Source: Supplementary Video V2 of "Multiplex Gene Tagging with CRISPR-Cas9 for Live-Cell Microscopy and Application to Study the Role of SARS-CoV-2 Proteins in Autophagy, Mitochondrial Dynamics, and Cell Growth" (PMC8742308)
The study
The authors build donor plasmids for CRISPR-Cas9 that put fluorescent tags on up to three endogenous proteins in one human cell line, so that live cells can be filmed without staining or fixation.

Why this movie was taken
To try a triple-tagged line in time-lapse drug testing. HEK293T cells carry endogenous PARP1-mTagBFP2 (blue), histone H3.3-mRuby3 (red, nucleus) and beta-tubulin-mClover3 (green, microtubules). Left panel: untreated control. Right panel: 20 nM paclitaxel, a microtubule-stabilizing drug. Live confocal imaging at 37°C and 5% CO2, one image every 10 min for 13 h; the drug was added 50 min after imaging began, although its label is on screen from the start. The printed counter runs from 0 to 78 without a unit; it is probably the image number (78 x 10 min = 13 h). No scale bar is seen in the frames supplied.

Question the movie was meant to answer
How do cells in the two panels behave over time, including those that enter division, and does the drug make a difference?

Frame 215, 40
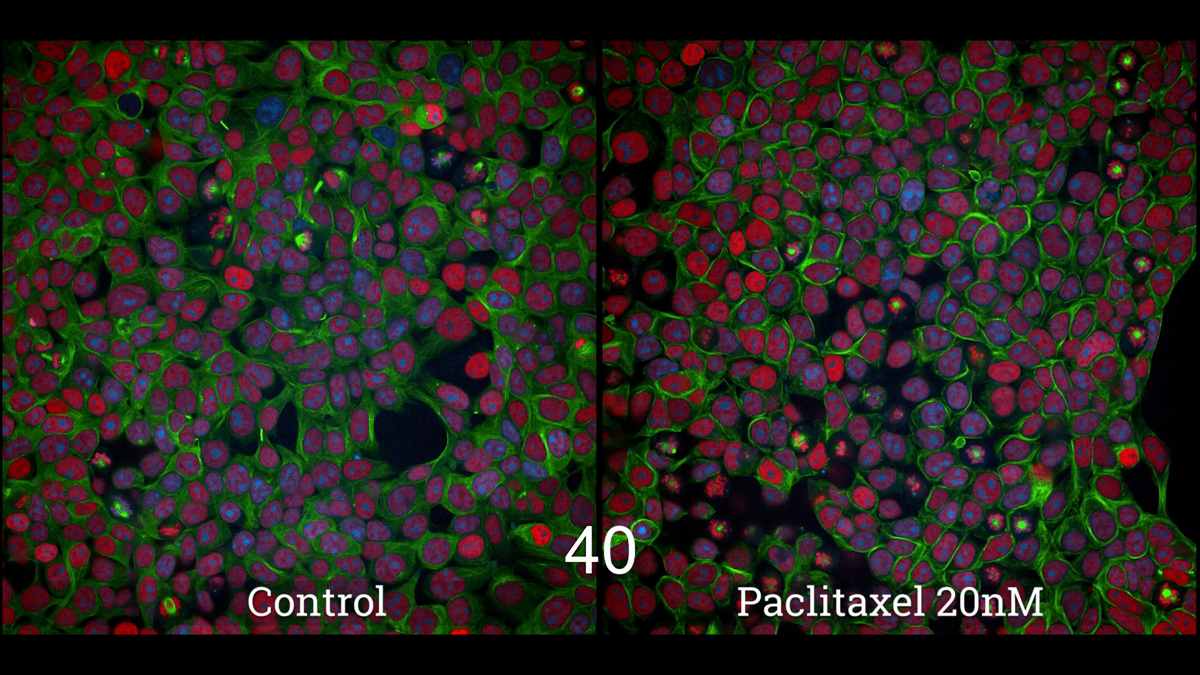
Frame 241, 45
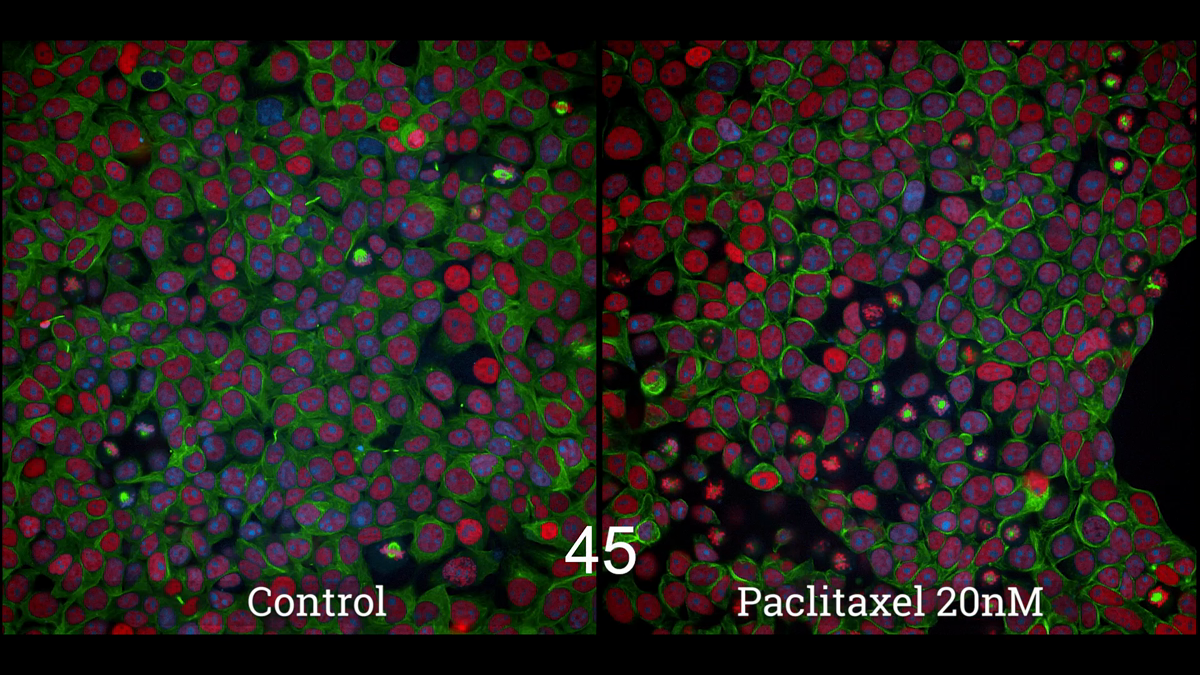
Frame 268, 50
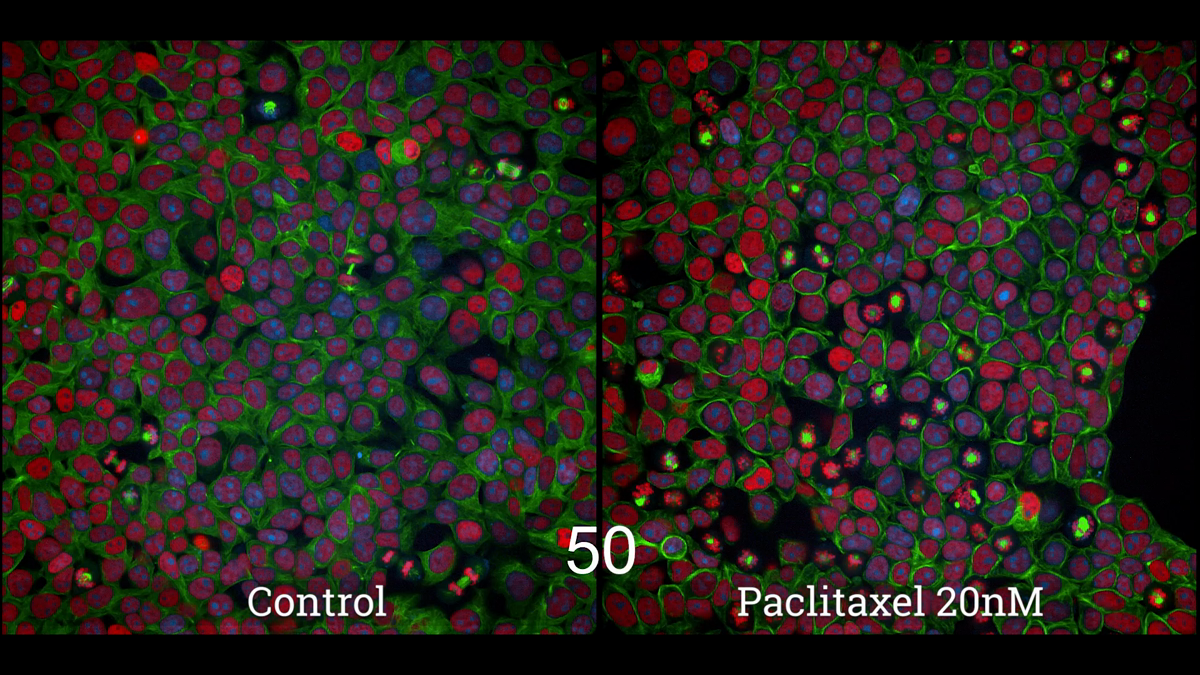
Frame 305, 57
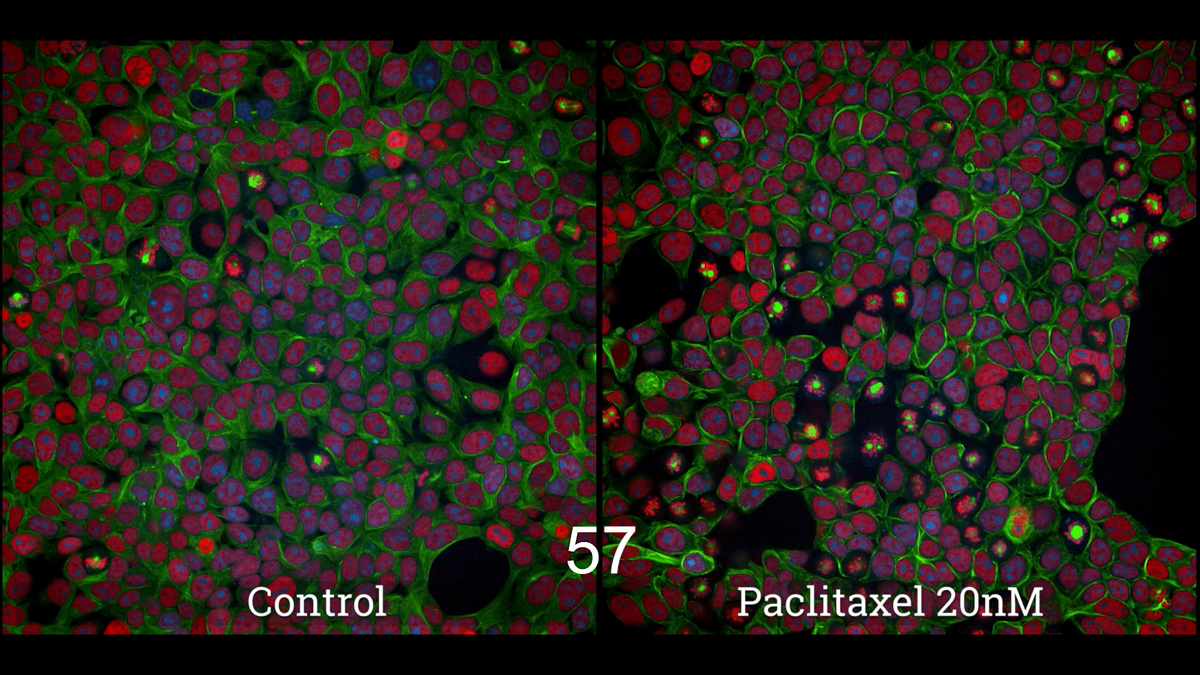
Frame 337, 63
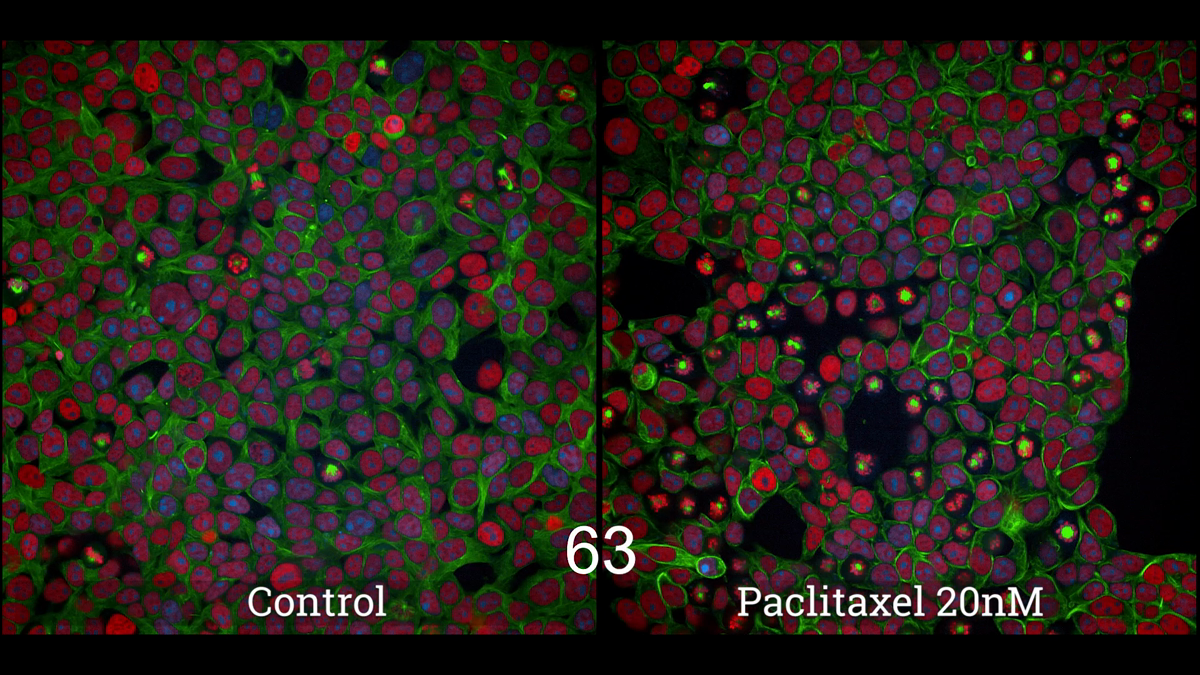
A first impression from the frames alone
Drug-bundled interphase tubulin breaks into several foci at entry, which later clump. Cells with a thick tubulin shell or bars acquire several separate foci within one image (37-38, 46-47, 50-51), and in some these gather into one or two masses over the next few images (51-54, 72-74). Extra poles could come from stabilized polymer inherited from interphase rather than from new nucleation or extra centrosomes. That would make the state of the interphase array influence spindle geometry. The sequence is seen; the origin of the foci is inferred.

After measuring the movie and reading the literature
Drug-stiffened microtubules become several clumps as mitosis starts
In paclitaxel-treated human cells, 12 of 26 followed cells began division with three or more bright microtubule clumps or bars, which usually merged into fewer masses; this behaviour of the drug was already published, and the movie does not prove that the clumps come from the old microtubules.

Cells normally take apart their interphase microtubules before building a spindle. Does paclitaxel make them carry bundled microtubules into mitosis and turn these into extra poles? The direct test, marking bundle polymer and following it beside a centrosome marker, cannot be done here, and the indirect tests were null. The sequence is therefore confirmed, but its cause is not.

The file has 78 distinct images. At counter 46 one treated cell has a thick shell around condensed chromatin; ten minutes later it has four bright bodies, then two, then one. A second has bars around its chromosomes at 46, four bodies at 47 and one mass by 55-56. The other named intervals also show several foci, with one cell clumping over 72-74.

I then scored 31 treated and 25 control entries as shuffled green-only pictures. Three or more bodies appeared in 12 of 26 treated entries after c9, in 0 of 5 at c6-8, and in 0 of 25 controls (late vs control P = 0.00009; late vs early P = 0.13). I had seen these cells before, so the blinding is partial. A simple automated count was not significant (P = 0.18). The other 14 late entries scored lower, two of them doubtful. Of 11 multi-body cells followed, 8 reached one mass in the plane at some point; two did not and one was unclear.

The shell, bars and clumps of three cells suggest inherited polymer. However, bundle direction one image earlier did not significantly predict where foci appeared (P = 0.24; P = 0.085 with all 26 late cells), and green signal rose as clumps formed in both cells measured. New assembly remains possible. Centrosomes were not marked, and a prophase dot measure did not separate the panels.

The source paper reports only failed cytokinesis, with one late field in Fig. 3B; the supplementary figure texts do not concern paclitaxel.

The biology is published. PMC4015978 followed living HeLa cells in 12 nM paclitaxel: asters begin at the cell edge, become commoner with time in drug, and consolidate in almost half of cells. PMC5778756 shows that Taxol preserves interphase microtubules through prophase, giving clumps and sometimes multipolar spindles, and uses this to explain why the drug must act early. That is the first reader's hypothesis.

What remains new is the endogenously tagged line and a clear ten-minute view of the shell breaking up. It is a good illustration of a known drug effect and should score low for novelty.

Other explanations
1. New nucleation or regrowth at the cortex or near chromatin, old polymer contributing little: about 20-25% as main route. For: rising green in A and B, no significant angular memory; PMC4015978 calls the peripheral stage nucleation. Against: shell-to-bar-to-clump stages in A, B and T60.
2. Extra or split centrosomes: about 5%. For: no centrosome marker; the prophase dot measure did not separate the panels (median 5.0 treated, 4.1 control). Against: 0 of 25 controls have three or more bodies; PMC4015978 says such asters are not from centrosome over-duplication.
3. Focus change or neighbours' bundles: explains some later losses (A at c55-57, D at c39-40) but not the 12 of 26 against 0 of 25 contrast. About 3%.
4. Paclitaxel crystals (PMC2194920, abstract only): about 1%; clumps arise at mitotic entry at 20 nM.

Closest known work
PMC4015978 (opened), nearest. GFP-beta-tubulin HeLa, 12 nM paclitaxel, live. Same: multiple asters at entry, first at the cell periphery; more frequent with time after drug (9% at 2 h, 60-62% later); almost half of cells consolidate asters over 3 h. Differs: 30-min imaging; peripheral stage called nucleation; NuMA and the 1-min imaging tested with taccalonolide A; interphase bundling said to need micromolar drug.
PMC5778756 (opened). HeLa, 1-2 nM Taxol or non-phosphorylatable Ensconsin/MAP7. Same: undissolved interphase microtubules form clumps that disturb spindles and can give multipolarity; it explains by this why Taxol must be present before or in early prophase. Differs: lower dose, partly flattened cells, few cells.
Hornick et al. 2008 (spindle formation in taxol-treated cells): from memory only, not found in searches; a lead.
PMC2719800 (not opened): pole coalescence in untreated cancer cells.
Left as new: only the endogenously tagged HEK293T line at 20 nM and the 10-min picture of shells breaking into bars.

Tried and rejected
Automated count: not significant (P = 0.18). Angular bundle-to-focus memory: null twice. Prophase centrosome dot: panels overlap. Early against late entry: 0 of 5 vs 12 of 26, P = 0.13; 0.048 only if two doubtful cells are added. Tubulin conservation: undecidable from one plane; green rose. Claim that all multi-focus cells clump: rejected, T34 and T79 did not.

